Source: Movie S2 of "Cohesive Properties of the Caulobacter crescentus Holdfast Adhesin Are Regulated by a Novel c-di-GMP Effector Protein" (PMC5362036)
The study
Caulobacter crescentus is a freshwater bacterium whose division gives a motile swarmer cell and a sessile stalked cell. Stalked cells attach to surfaces with the holdfast, a polysaccharide-containing adhesin at the tip of the stalk. The authors study hfsK, which encodes a predicted N-acyltransferase, and test whether it matters for holdfast and attachment.

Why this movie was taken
It is part of the tests of mutants under shear stress. Cells lacking hfsK (ΔhfsK) were grown in a microfluidic channel (40 µm wide, 25 µm high) with a constant flow of PYE medium. The medium contained 1 µg/ml Oregon green-labelled wheat germ agglutinin, a lectin that stains holdfast, but the first and last frames are greyscale transmitted light with no visible fluorescence colour. Single panel; the flow direction is not stated. According to the caption, an arrow marks one cell during the movie. Printed clock 0 to 560 s, 281 frames, so about 2 s per frame. Scale bar 3 µm.

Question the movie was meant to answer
How do ΔhfsK cells behave at the channel surface under flow over several minutes?

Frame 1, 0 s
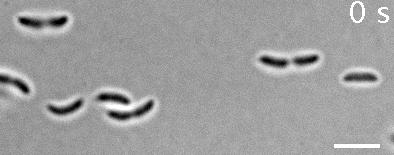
These ΔhfsK Caulobacter cells sit at the channel wall while flowing medium pulls on them, and whether they stay put depends on the anchor at one pole. In wild-type cells, known from other work, flagellum and pili help a swarmer make first contact. The cell then exports and secures a polysaccharide holdfast at that pole, where the stalk later grows. The stalked mother stays glued down through successive divisions, while the opposite pole builds a flagellum and releases a new swarmer. HfsK, a predicted N-acyltransferase, probably modifies a holdfast component, so its loss could weaken cohesion within the adhesin, its grip on the surface or its hold on the cell. Constant shear tests all three.

At 0 s the population is mixed in cell-cycle stage. Short, unconstricted cells about 2 µm long lie among predivisional cells of nearly 4 µm, one pinched so deeply that its two halves look almost separate, so the mutant grows and divides. Most long axes lie roughly parallel, as expected if drag swings tethered cells downstream, though one frame cannot prove attachment. Stalks are not resolved and no lectin signal is visible, so which pole is anchored, and whether holdfast is present there, remains open.

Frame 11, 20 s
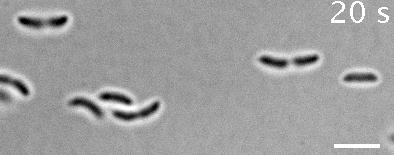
One short ΔhfsK cell is now creeping along the wall without letting go, which suggests an anchor that yields under shear. It travels about 1.3 µm in 20 s, barely moving at first and then reaching roughly 0.1 µm/s. A free cell would probably be swept away much faster, so something still holds it, plausibly a holdfast that stretches or slips along the surface. Flagellar swimming would be much faster; pilus-driven movement is less likely but not excluded.

Between 12 and 14 s its curvature flips, so the crescent-shaped body has rolled about its long axis, as a cell held at one pole could.

Its two downstream neighbours (if it is drifting with the flow) also yield: the short one shifts about 0.2 µm, and the predivisional one jumps about 0.4 µm between 18 and 20 s, while the creeping cell is still about 0.6 µm short of it. Independent slippage, or flow squeezed ahead of the approaching cell, could explain that jump. The isolated cells hold still, so anchorage varies between cells of this mutant.

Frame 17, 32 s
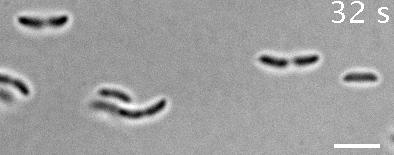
The creeping ΔhfsK cell keeps being drawn downstream without letting go, so whatever tethers it goes on yielding under steady load. It covers another 1.3 µm or so in 12 s, still near 0.1 µm/s. In a companion movie of this mutant with lectin-stained holdfast (Movie S1), the main stained patch stays in place while its cell is carried about 16 µm downstream, leaving a faint stained line behind. So this cell, too, is probably drawing its adhesin out into a thread rather than dragging one patch along the wall, although no thread can be seen in transmitted light.

The predivisional cell slips another 0.4 to 0.5 µm the same way, a little over half of it by 24 s, while a gap still separates it from the creeping cell. This favours independent slippage over contact, although altered flow between close cells could contribute.

By 32 s the creeping cell has swung into line with the predivisional cell's near pole and turned pale. Its body has probably tilted or lifted out of focus while still held. In the same 2 s, the short neighbour shifts sideways by roughly 0.2 µm and loses some contrast, suggesting contact or disturbed flow. The isolated cells remain fixed.

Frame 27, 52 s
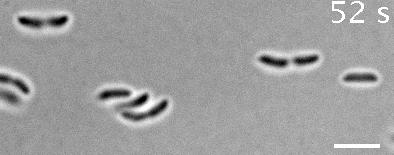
The creeping ΔhfsK cell stays loosely held: it swings through the medium, then is drawn downstream between its two neighbours. At 36 s its place beside the predivisional cell is almost empty and a faint, out-of-focus crescent lies about 1.5 µm to the side. By 38 s a pale, foreshortened body is back. This is probably one cell pivoting on a flexible tether, though a passing cell could have made the faint crescent. It stalls until 42 s, then slips into the gap with its leading pole in focus and its trailing end still pale, advancing near 0.1 µm/s again. It therefore passes between its neighbours.

The short neighbour pivots, its downstream pole shifting about 0.5 µm away from the newcomer, probably pushed. The predivisional cell yields a further 0.2 µm or so downstream, so its own slip, about 1 µm in all, is only now ending. At the upstream edge, another partly defocused cell creeps about 0.5 µm the same way beside a stationary one, so slippage is not unique to the first cell.

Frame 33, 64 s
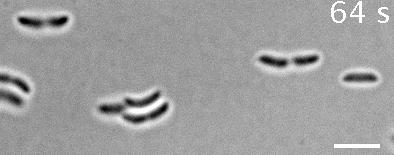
The creeping ΔhfsK cell works free of the gap and settles alongside the predivisional cell, still anchored but slipping. It barely advances until about 56 s, then moves roughly 0.7 µm by 64 s, again near 0.1 µm/s. Its pale trailing half comes into focus at 62 s, so the whole body now probably lies flat against the wall. The pause fits crowding or a briefly firmer anchor.

Its short neighbour tilts further away until 60 s. Within 2 s it then swings across the newcomer's tail, its upstream pole moving about 0.7 µm sideways and its downstream pole over 1 µm, with almost no downstream drift. That supports pushing followed by release, and suggests a flexible tether, perhaps an unresolved stalk, or an anchor that slipped sideways. Its blurred downstream end suggests tilt or overlap.

The loosely held upstream cell also comes into focus, creeping only about 0.2 µm. The isolated cells remain fixed.

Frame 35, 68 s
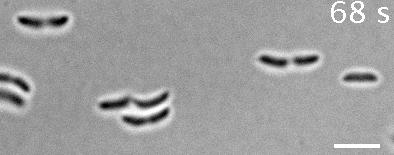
The creeping ΔhfsK cell keeps slipping while held, and the cells beside it reorient around anchors of their own. It advances another 0.5 µm or so in 4 s, slightly above its usual 0.1 µm/s and without a jump, so the anchor is still probably dragging or stretching rather than breaking.

As its tail clears, the short neighbour swings in behind it. The neighbour's downstream pole moves about 0.4 µm sideways and sharpens, while its upstream pole moves only about 0.2 µm and gains no downstream distance. This fits the earlier tilt or overlap being relieved, with drag realigning a cell held near its upstream pole.

The predivisional cell also pivots: its downstream pole shifts about 0.3 µm away from the passing cell, while its upstream pole barely moves. That suggests upstream anchorage, with the push coming from contact or from flow squeezed between the bodies.

The loosely held upstream cell creeps barely 0.1 µm, and the isolated cells remain fixed.

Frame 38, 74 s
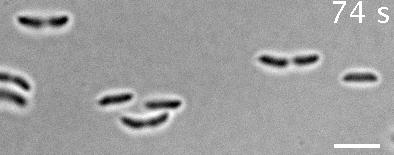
The creeping ΔhfsK cell goes on being drawn downstream and now swings and rolls without breaking free. Both poles advance about 0.7 to 0.8 µm in 6 s, in similar steps and only slightly above its usual 0.1 µm/s. That fits a weak holdfast paying out continuously better than successive detachments.

The cell keeps its crescent outline until 72 s. By 74 s its leading pole has swung about 0.6 µm sideways, just beyond the predivisional cell's downstream pole, and the body looks straight. It has probably rolled so that its curvature is seen edge-on, while drag turns it into line as its neighbour stops obstructing it. A flexible polar tether would allow both motions.

The short neighbour wobbles around an upstream pole that gains no downstream distance, supporting a pivot there. The predivisional cell's downstream pole moves another 0.3 µm aside while its upstream pole stays within about 0.1 µm, so its anchor holds despite the crowding. The isolated cells remain fixed.

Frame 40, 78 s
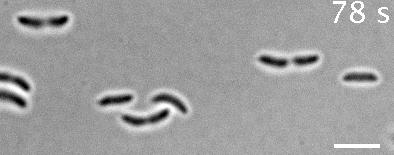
The creeping ΔhfsK cell rolls on its yielding tether while still being drawn downstream. Its trailing pole advances about 0.2 µm per 2 s step on average, so its speed stays near 0.1 µm/s even as its orientation changes. This suggests that the tether lengthens steadily and lets the body turn freely on it, rather than the roll marking a release.

The cell looks straight until 76 s, with a paler trailing half that is probably tilted out of the focal plane. By 78 s it is a sharp crescent again, which supports the earlier edge-on reading: the body rolled within one 2 s step and now lies flat. Its leading pole swings about 0.4 µm sideways, and its concave side wraps the predivisional cell's downstream pole.

That neighbour's pole shifts back about 0.2 µm toward the creeping cell, probably as crowding eases, while its upstream pole moves 0.1 µm or less in the downstream direction. The short neighbour and isolated cells hold their places.

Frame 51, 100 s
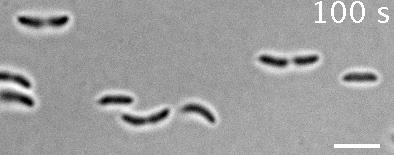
The creeping ΔhfsK cell clears its predivisional neighbour and keeps moving at almost the same pace, so crowding neither drove nor mainly limited its movement. It advances about 1.9 µm in 22 s, close to 0.09 µm/s, with no jump as the gap opens. Steady drag on a tether that keeps lengthening explains this better than pushing.

Until about 92 s its trailing pole also shifts roughly 0.7 µm sideways, behind the neighbour's downstream pole, before travelling almost straight downstream. The body was probably held aside and swings back into line with its tether once the obstacle is passed. That tether should now run upstream past the predivisional cell. The creeping cell's upstream tip pales from about 92 s, suggesting that it tilts out of focus.

The predivisional cell stays put despite its recent pivoting, and the short neighbour only turns slightly into line with the flow. The loosely held upstream cell creeps another 0.5 µm, about a quarter as fast, beside a nearly stationary companion. Thus anchor resistance probably varies from cell to cell; the isolated cells remain fixed.

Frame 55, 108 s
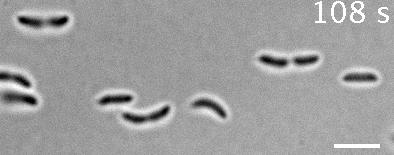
The creeping ΔhfsK cell stays held while its tether goes on yielding, now in open space beyond its neighbours. It advances about 0.7 µm in 8 s, still near 0.09 µm/s, but unevenly: the first 2 s step is only about 0.1 µm and the last about 0.2 µm. This suggests that resistance varies, though a fluctuating load could do the same. Both poles also shift about 0.3 µm sideways together with the crescent unchanged, so the cell drifts across the flow bodily rather than pivoting about one end.

The predivisional cell shifts about 0.15 µm to the same side while gaining almost no downstream distance, and the short neighbour tilts slightly; the isolated cells do not respond. A holdfast thread running from the creeping cell back past these two would press on them as it moves aside, which is a guess but fits which cells respond. A local change in flow could also contribute.

The loosely held upstream cell creeps about 0.2 µm and straightens in outline as its upstream half blurs, probably rolling or tilting on its anchor. Its companion stays fixed, so differences in holding strength persist even between adjacent cells.

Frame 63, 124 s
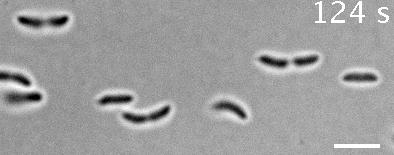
The creeping ΔhfsK cell's tether keeps yielding at an almost constant rate, so drag and the resistance of the adhesin seem close to balance. The cell covers about 1.3 µm in 16 s, near 0.08 µm/s, in fairly even steps with little further sideways drift. This fits viscous-like drawing out of a poorly cohesive holdfast; ΔhfsK holdfasts are reported elsewhere to be less cohesive and less adhesive than normal (PMC8449245). The crescent neither rolls nor swings, but its upstream pole becomes gradually paler and blurred by 122 to 124 s, so that end probably tilts out of focus while the downstream half stays level.

The loosely held upstream cell creeps only about 0.3 µm, roughly a quarter as fast. Its downstream pole swings about 0.3 µm toward its fixed companion, and its body straightens while the upstream half stays blurred, which supports slow rolling or pivoting on a weak anchor.

The short neighbour, the predivisional cell beside it and the isolated cells hold still. The deeply pinched one also stays joined and anchored.

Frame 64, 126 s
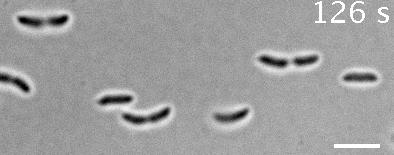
The loosely held upstream ΔhfsK cell has apparently detached: it is in place at 124 s and gone at 126 s. It had been creeping at only about 0.02 µm/s, and it is not visible anywhere downstream, so flow probably carried it away or out of focus within 2 s. Prolonged yielding therefore seems able to end in sudden release. Failure could lie between holdfast and surface, within the holdfast or between holdfast and cell; without visible lectin signal these cannot be separated.

Its companion's downstream pole swings about 0.5 µm into the vacated space, so the departing cell had probably been crowding it or altering its local flow. The companion stays attached.

In the same 2 s the creeping cell's curvature flips as it rolls about its long axis and it shifts about 0.5 µm sideways, while gaining only about 0.1 µm downstream, so its tether still holds. The predivisional cell, several µm behind it, pivots about 1.5° to the same side. The released cell or its trailing holdfast may have struck the creeping cell or its tether on the way past, though no contact is seen. The isolated cells hold still.

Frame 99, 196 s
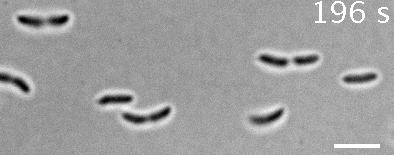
The tether of the creeping ΔhfsK cell now resists shear more strongly, so the cell slows without stopping. It covers about 2.3 µm in 70 s, averaging 0.03 µm/s against 0.08 µm/s before. Its pace also varies: it briefly reaches about 0.06 µm/s between 150 and 160 s, then falls below 0.02 µm/s by the end. A holdfast thread could resist more as it lengthens and tightens, or as the easily drawn adhesin runs down; the stained ΔhfsK cell of Movie S1 likewise ran fast and then nearly stopped while its patch stayed fixed. Weaker local flow is also possible, and the fixed cells cannot report it.

The cell lies flat at 138 s, but its upstream half soon blurs again and stays so during both the faster and slowest phases, so tilt alone does not set its speed. The crescent keeps its orientation.

The predivisional cell, its short neighbour and the companion of the lost cell hold their places. The isolated short cell only rocks by a few degrees, and the deeply pinched cell remains paired and anchored.

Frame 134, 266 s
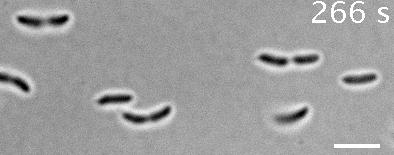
The creeping ΔhfsK cell stays in its slower regime, so the increased resistance was not a brief catch: its tether still yields, but more stiffly. The cell covers about 1.5 µm in 70 s, near 0.02 µm/s, easing from roughly 0.027 µm/s at the start to just under 0.02 µm/s by the end, with no sampled stall or jump. This smooth decline fits a thread of adhesin that stretches ever more slowly under constant drag, as a viscoelastic gel would, though the thread itself is not visible. Slow creep need not mean security, since the lost upstream cell crept at this rate before release.

The crescent keeps its curvature and heading. Its upstream half is blurred by 208 s, sharper around 232 s and pale again at 266 s, so that end moves in and out of the focal plane on its tether without clearly changing the pace.

The other cells hold their places under the same flow. The deeply pinched cell also remains paired; separation is not visible.

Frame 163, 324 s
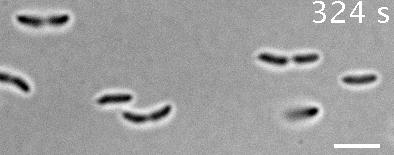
The tether of the creeping ΔhfsK cell yields still more stiffly, while the body on it slowly rolls. The cell advances only about 0.7 µm in 58 s, averaging 0.012 µm/s with no stall or jump, clearly less than the nearly 0.02 µm/s at the end of the last interval. Continued slowing favours resistance that builds gradually, as in a thread nearing the length at which its tension balances drag, though a slow fall in flow would look the same.

From about 304 s the crescent straightens and its upstream half fades further, while the downstream pole stays sharp. The curvature is probably turning edge-on, with the upstream half moving out of the focal plane. A ΔhfsK cell dangling on a holdfast thread in Movie S3 looks the same, its upstream half pale and its downstream tip dark, which suggests that here too the upstream pole is the tethered one. Focus alone does not show whether that half is rising or dipping.

The other cells hold, and the deeply pinched pair stays together.

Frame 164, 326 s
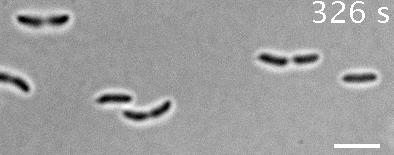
The creeping ΔhfsK cell has apparently lost its tether: it is still held at 324 s and absent at 326 s, after more than five minutes of creep. To leave the view downstream in 2 s it must have moved at 2 to 3 µm/s or more, some 200 times its last creep rate, unless it lifted out of focus. Either way, the tether had been holding it against the flow.

In the same 2 s the predivisional cell pivots about 4°, with a 0.2 µm sideways shift that persists in the next frame, and its short neighbour turns about 3°, although both lie some 10 µm upstream of the lost cell. Flow carries a freed cell away from them, so the likeliest link is a taut holdfast thread that ran back past these cells, pressed on them and went slack when it broke. In Movie S3, a dangling ΔhfsK cell vanishes and its stained holdfast snaps back more than 10 µm upstream within half a second, staying attached there. A break near the cell end would fit here as well, but the break itself is not visible.

Release came at the slowest creep, so slowing marked rising tension rather than a safer grip, probably. This repeats the upstream cell's fate: both persistent creepers ended by vanishing abruptly. The isolated short cell rocks slightly, but it and the others hold.

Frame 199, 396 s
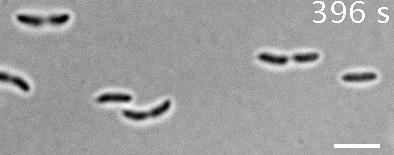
The six remaining ΔhfsK cells all hold against the flow for these 70 s. Neither of the vanished creepers returns to its place, which favours true detachment over a brief lift out of focus. The survivors' anchors do not measurably slip. The isolated short cell swings repeatedly through about 5 to 8° while its position along the flow stays fixed, as a flexible tether would allow.

The predivisional cell is informative because it slipped about 1 µm in the first 50 s yet now stays put beside its short neighbour, keeping the heading it took when the creeping cell was lost. Early slippage therefore need not end in release, so some mutant anchors may settle or gain contact. Probably the holdfasts differ in amount, age or cohesion, but no lectin signal is visible to test this.

The deeply pinched pair remains joined, but its halves straighten, the angle between them falling from about 18° to 14°. The link is perhaps becoming more flexible. Growth is not detectable, as expected over about a minute in a cell cycle known to last more than an hour.

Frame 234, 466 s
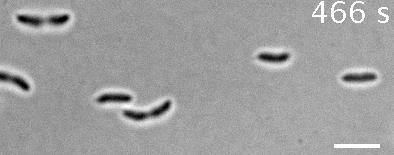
The deeply pinched ΔhfsK cell has divided: its downstream half is in place at 456 s and gone at 458 s, while the upstream half, beside the authors' arrow, stays put. This is probably a swarmer birth. The last envelope link gives way and the unanchored daughter is carried off by flow or swims away, leaving a stalked mother glued near her upstream pole.

The final separation is abrupt, but the joint loosens first. The angle between the halves falls from about 14° at 400 s to 9° by 442 s, and at 456 s the daughter turns by another 3° and moves about 0.04 µm away from her mother. That fits a thin, flexible link about to part; flagellar rotation and drag may have helped, but neither is resolved.

The mother's new, downstream pole swings about 0.2 µm sideways and her crescent becomes more obvious, as expected once a joined partner no longer constrains her. Unlike the two creepers, this cell was lost through division, not anchor failure, so departure alone does not measure holdfast strength in this mutant. This mother's anchor survives the birth, and the other cells also hold.

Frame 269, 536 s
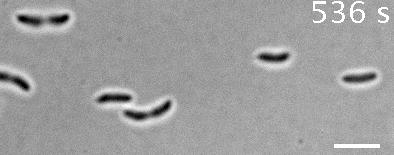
All six remaining ΔhfsK cells stay anchored through these 70 s, including the mother that has just shed her daughter. None moves downstream by more than about 0.1 µm, so any slippage is below roughly 0.002 µm/s, several times slower than even the final creep of the lost cell. The mutant's anchors therefore differ widely in holding strength under the same flow, and losing HfsK does not abolish attachment. The weakest may simply have been removed already, leaving a better-held group, but with so few cells that is a guess.

The isolated short cell turns about 5° at 468 s and then keeps flickering within a range of about 4°, without moving downstream, so its tether still allows a slight pivot. The mother holds the orientation she took after division. The two remaining predivisional cells stay joined, with no measurable deepening of their constrictions, as expected over so short a time.

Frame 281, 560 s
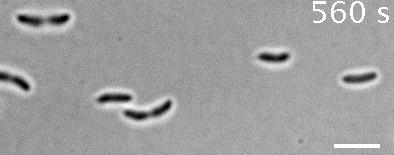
The six remaining ΔhfsK cells, including the mother left by the division, end the movie still anchored, with no measurable downstream slip in these last 24 s. The isolated short cell briefly swings by about 3° at 540 s and is back by 542 s. It rocks on a compliant tether, plausibly nudged by small fluctuations in flow or its own motility. The two predivisional cells stay joined.

Over 560 s, then, two cells crept persistently and vanished abruptly, the predivisional cell slipped early and then held, and the rest stayed nearly fixed. This fits an adhesin that still forms without HfsK but holds unreliably. Movies S1 and S3 of the same mutant show holdfast drawn into threads behind cells, and other work reports that ΔhfsK holdfasts stick to glass yet are less cohesive and fail to anchor cells (PMC8449245). Weak cohesion within the holdfast is therefore the likeliest reason for the creeping here. Without a wild-type comparison or visible lectin signal in this movie, neither the size of the defect nor the layer that failed can be judged directly.

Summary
A *Caulobacter* cell resists flow through holdfast at one pole, so its motion along the wall reports how firmly that anchor holds. Most ΔhfsK cells here stayed nearly fixed, but a few yielded. One short cell crept downstream from the start, at about 0.1 µm/s. It rolled and swung on a flexible tether, passed between two neighbours (about 36–100 s), then slowed from about 0.08 µm/s at 124 s to 0.012 µm/s by 324 s. After roughly 15 µm it was gone at 326 s, probably detached; in the same 2 s the predivisional cell some 10 µm upstream pivoted about 4°, as if a taut thread had gone slack. A second, upstream creeper, moving at about 0.02 µm/s, vanished between 124 and 126 s. The predivisional cell had slipped about 1 µm in the first 50 s, pivoted as the creeper passed, then held. Between 456 and 458 s the deeply pinched cell divided, after its two halves had straightened against each other. Its downstream daughter left, while the mother stayed anchored. Six cells remained at 560 s. The adhesin therefore probably still forms without HfsK, but holds unreliably, most likely because it can be drawn out into threads.

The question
Under constant flow, ΔhfsK cells behave unevenly: most hold for minutes, while some creep downstream without immediately letting go, and the two persistent creepers are suddenly lost. The 0, 68, 124 and 324 s frames show the long creep; pairs at 124/126 s and 324/326 s show the losses; 560 s shows the survivors. The movie answers the descriptive question clearly for these few cells. It only partly addresses what HfsK does: there is no wild-type comparison, flow was not measured, and no lectin signal shows the tether. Movies S1 and S3 of the same mutant fill part of that gap: the main stained patch stays in place while a cell is carried about 16 µm away, and a stained thread snaps back when its cell is lost. They favour weak cohesion within the holdfast over a patch sliding along the wall. The division loss must not be counted as detachment.

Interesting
1. The creeping cell slows about eightfold before vanishing. A stretching holdfast thread may tighten until it breaks, or flow may have fallen. The slowing is clear, its cause a guess. Tracking many cells with beads reporting local flow, and imaging labelled holdfast at the same time, would show whether thread length and tension predict release.

2. The predivisional cell follows the distant creeper: both shift to the same side at 100–108 s and at 126 s, and the predivisional cell swings back when the creeper is lost at 326 s. I am sure of the timing, less sure that an unseen thread links them. Lectin fluorescence in this same field would test it directly.

3. Neighbouring mutants differ greatly: the upstream creeper is lost beside a fixed companion, and the predivisional cell slips, then holds. Holdfast amount, age or maturation could differ. The variation is clear, the explanation speculative. Following cells from first attachment, with holdfast fluorescence and stepped shear, would test whether holding strength rises with age or size.

